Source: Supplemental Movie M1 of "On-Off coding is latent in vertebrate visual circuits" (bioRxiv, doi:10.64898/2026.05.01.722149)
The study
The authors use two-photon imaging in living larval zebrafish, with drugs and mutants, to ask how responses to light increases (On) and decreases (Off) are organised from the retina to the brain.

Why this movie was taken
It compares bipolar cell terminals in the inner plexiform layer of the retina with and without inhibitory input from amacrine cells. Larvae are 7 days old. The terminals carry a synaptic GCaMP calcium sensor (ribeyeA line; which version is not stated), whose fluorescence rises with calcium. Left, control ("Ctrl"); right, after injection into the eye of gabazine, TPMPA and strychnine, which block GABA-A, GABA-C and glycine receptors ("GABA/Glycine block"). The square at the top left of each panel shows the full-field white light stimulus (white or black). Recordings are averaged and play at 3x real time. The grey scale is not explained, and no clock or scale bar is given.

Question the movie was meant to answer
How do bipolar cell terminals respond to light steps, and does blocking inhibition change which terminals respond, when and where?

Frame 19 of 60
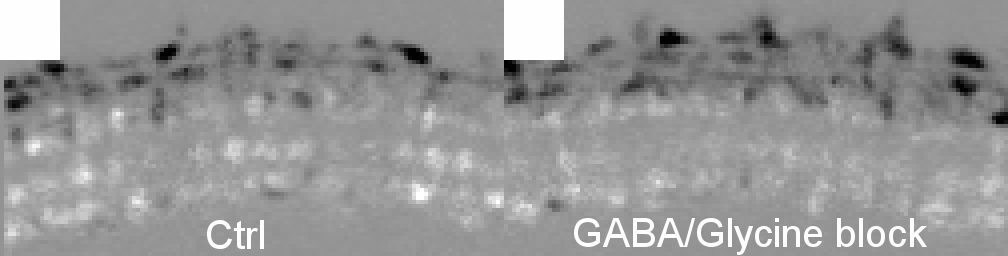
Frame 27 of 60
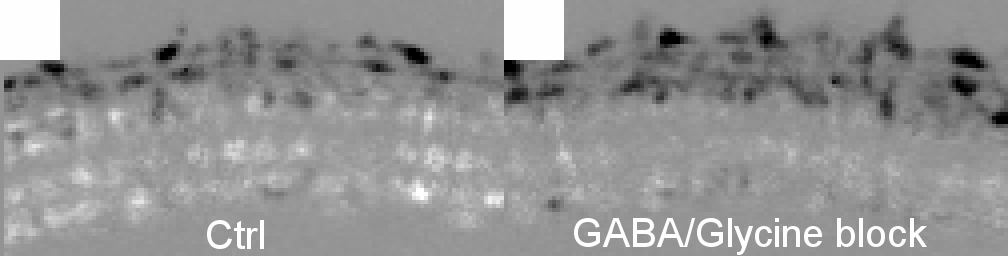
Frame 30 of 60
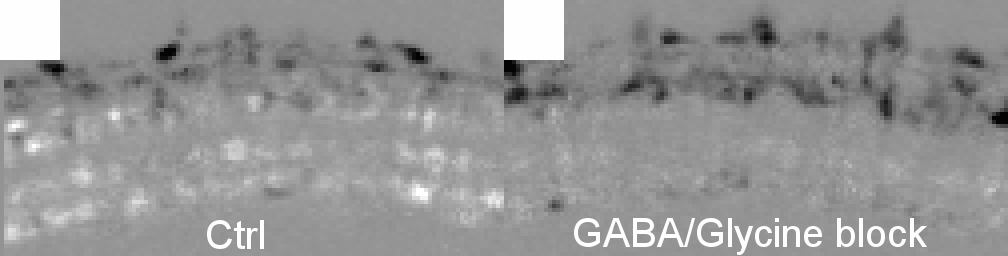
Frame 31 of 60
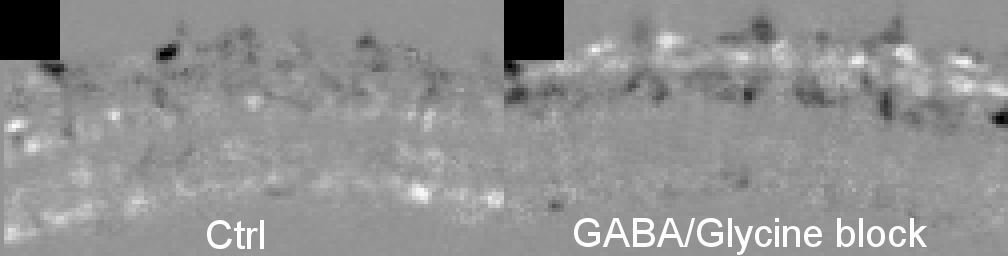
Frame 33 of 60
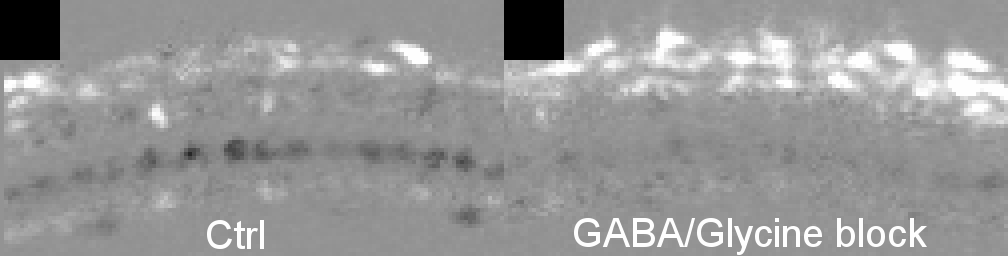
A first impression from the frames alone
Two neighbouring control sites gain calcium together during steady light, out of step with the stimulus. Seen: the Off terminal is strongly suppressed from about frame 3, lightens briefly around frames 14-17, darkens again at 19-22, then loses most of its suppression by 24-26. The deeper site is low in frames 1-4, is faintly raised at 16, climbs above baseline by 26-27, peaks around 29-31, is still raised at 33, fades by about 36 and is low again in frame 60. Nearby Off terminals, including the outermost dark one, stay suppressed. Inference: the paired brief and large episodes suggest a shared local source: one axon with two boutons, a local amacrine disinhibition, or a spontaneous calcium event that survived averaging. The deeper site's low-to-high-to-low course could instead be a real response delayed by about 25 frames. A delayed or locally gated channel would not fit a simple On/Off division.

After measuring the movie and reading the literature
Two neighbouring synaptic terminals flicker together during light
In one control recording from a fish retina, two neighbouring spots among bipolar-cell terminals gained calcium together twice while the light was steady and nearby terminals did not, perhaps a chance spontaneous event that survived averaging over repeats.

The cause cannot be settled from this movie, because it holds an average and no single repeats. What can be settled is that the event is in the pixels.

During steady light, Off bipolar terminals in the control retina are held at low calcium. One terminal at the left edge is suppressed like its neighbours until about frame 12, lifts for about five frames, is suppressed again, and from frame 22 regains more than half of its lost signal with the light still on. A second spot about six native pixels deeper rises at the same times and goes on rising until the light goes off. The first reader's description is accurate.

Of 30 Off response peaks counted in the panel, two show both bumps, and both belong to this spot; none of 31 On peaks does. Five other Off peaks within 20 pixels stay nearly flat. The pair's correlation is 0.89 against a maximum of 0.83 for other pairs at the same spacing, and its amplitude is about four times the largest such pair. The two bumps share a footprint with a gap between the spots. Movement fits badly: a three-pixel shift would explain much of the change at the Off terminal taken alone, but makes the deeper spot and the neighbours fit worse.

The coupling suggests a shared source; its nature is inferred. The likeliest is a spontaneous calcium event in one cell with two boutons, or in two coupled neighbours. The authors average five trials for traces and weight figures to suppress spontaneous events. Earlier work found that most fish bipolar terminals can spike and about a fifth spike without regard to the stimulus (PMC3235547), and that one cell can have several unequal boutons (PMC4205119).

Several measurements speak against a simple version. The spots diverge after frame 25. The deeper spot recovers slowly before the first bump, as a delayed response would, and a nearby On terminal dips during the second rise, as a local inhibitory change might cause. A single event in one of five repeats would have to be larger than the terminal's own light-dark swing. No such event occurs in the light phase of the two comparable panels, where artificial events of this size were always found.

Neither the text nor the figures opened (2, S2, 3 and 8) show the event. It is one example of a known kind. Its use is a caution: a small average can hold an event that resembles a delayed light response.

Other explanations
1. Repeatable slow or delayed light response at this spot: about 20%. For: B climbs after light onset before the first bump; A and B share both bumps. Against: A falls back between bumps; none of the 5 other Off peaks within 20 px follows.
2. Pause of a local inhibitory input to both boutons: about 15%. For: A recovers towards its dark level, not above; a nearby On terminal dips from about 64 to 47 during the second rise, and one weak site (rows 26-29, x 11-14) lifts. Against: must be confined to about 10 px. The block panel is another region and cannot test this.
3. Movement or focus change at the edge: about 7%. Against: checks. A focus change in one repeat, limited to the edge, is not excluded.
4. Optical bleed from A into B: about 3%. Against: trough and late divergence.

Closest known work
Nearest: PMC3235547 (opened, passages read). In vivo SyGCaMP2 imaging of zebrafish bipolar terminals: 93% could make fast calcium transients, 19% spiked without modulation by light step or contrast, graded signals could switch spontaneously. Same: calcium events out of step with the stimulus. Differs: no paired-bouton event in the passages read. Left as new: only one example of a coupled pair, seen in an average.
PMC4205119 (opened, passages): one bipolar cell has several terminals, and they differ in calcium kinetics with size; light-driven only.
PMC4848346 (opened, passages): GABAergic crossover inhibition sustains Off terminals; bears on rival 2.
PMC5025778 (opened, passages): spontaneous bipolar-terminal waves at 2.5-3.5 dpf that spread across cells; here 7 dpf and a small spot.

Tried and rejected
Whole-panel motion and local shift; black clipping; row-wide scan artefact; optical bleed; a general rise of Off terminals (2 of 30, both at this spot). Judging from Figure 2B brightness whether quality weighting had damped A: inconclusive (A is bright there, and panels are equalised). Using the block panel as an event control: rejected, since its changes are mostly decaying light responses and it is another region.

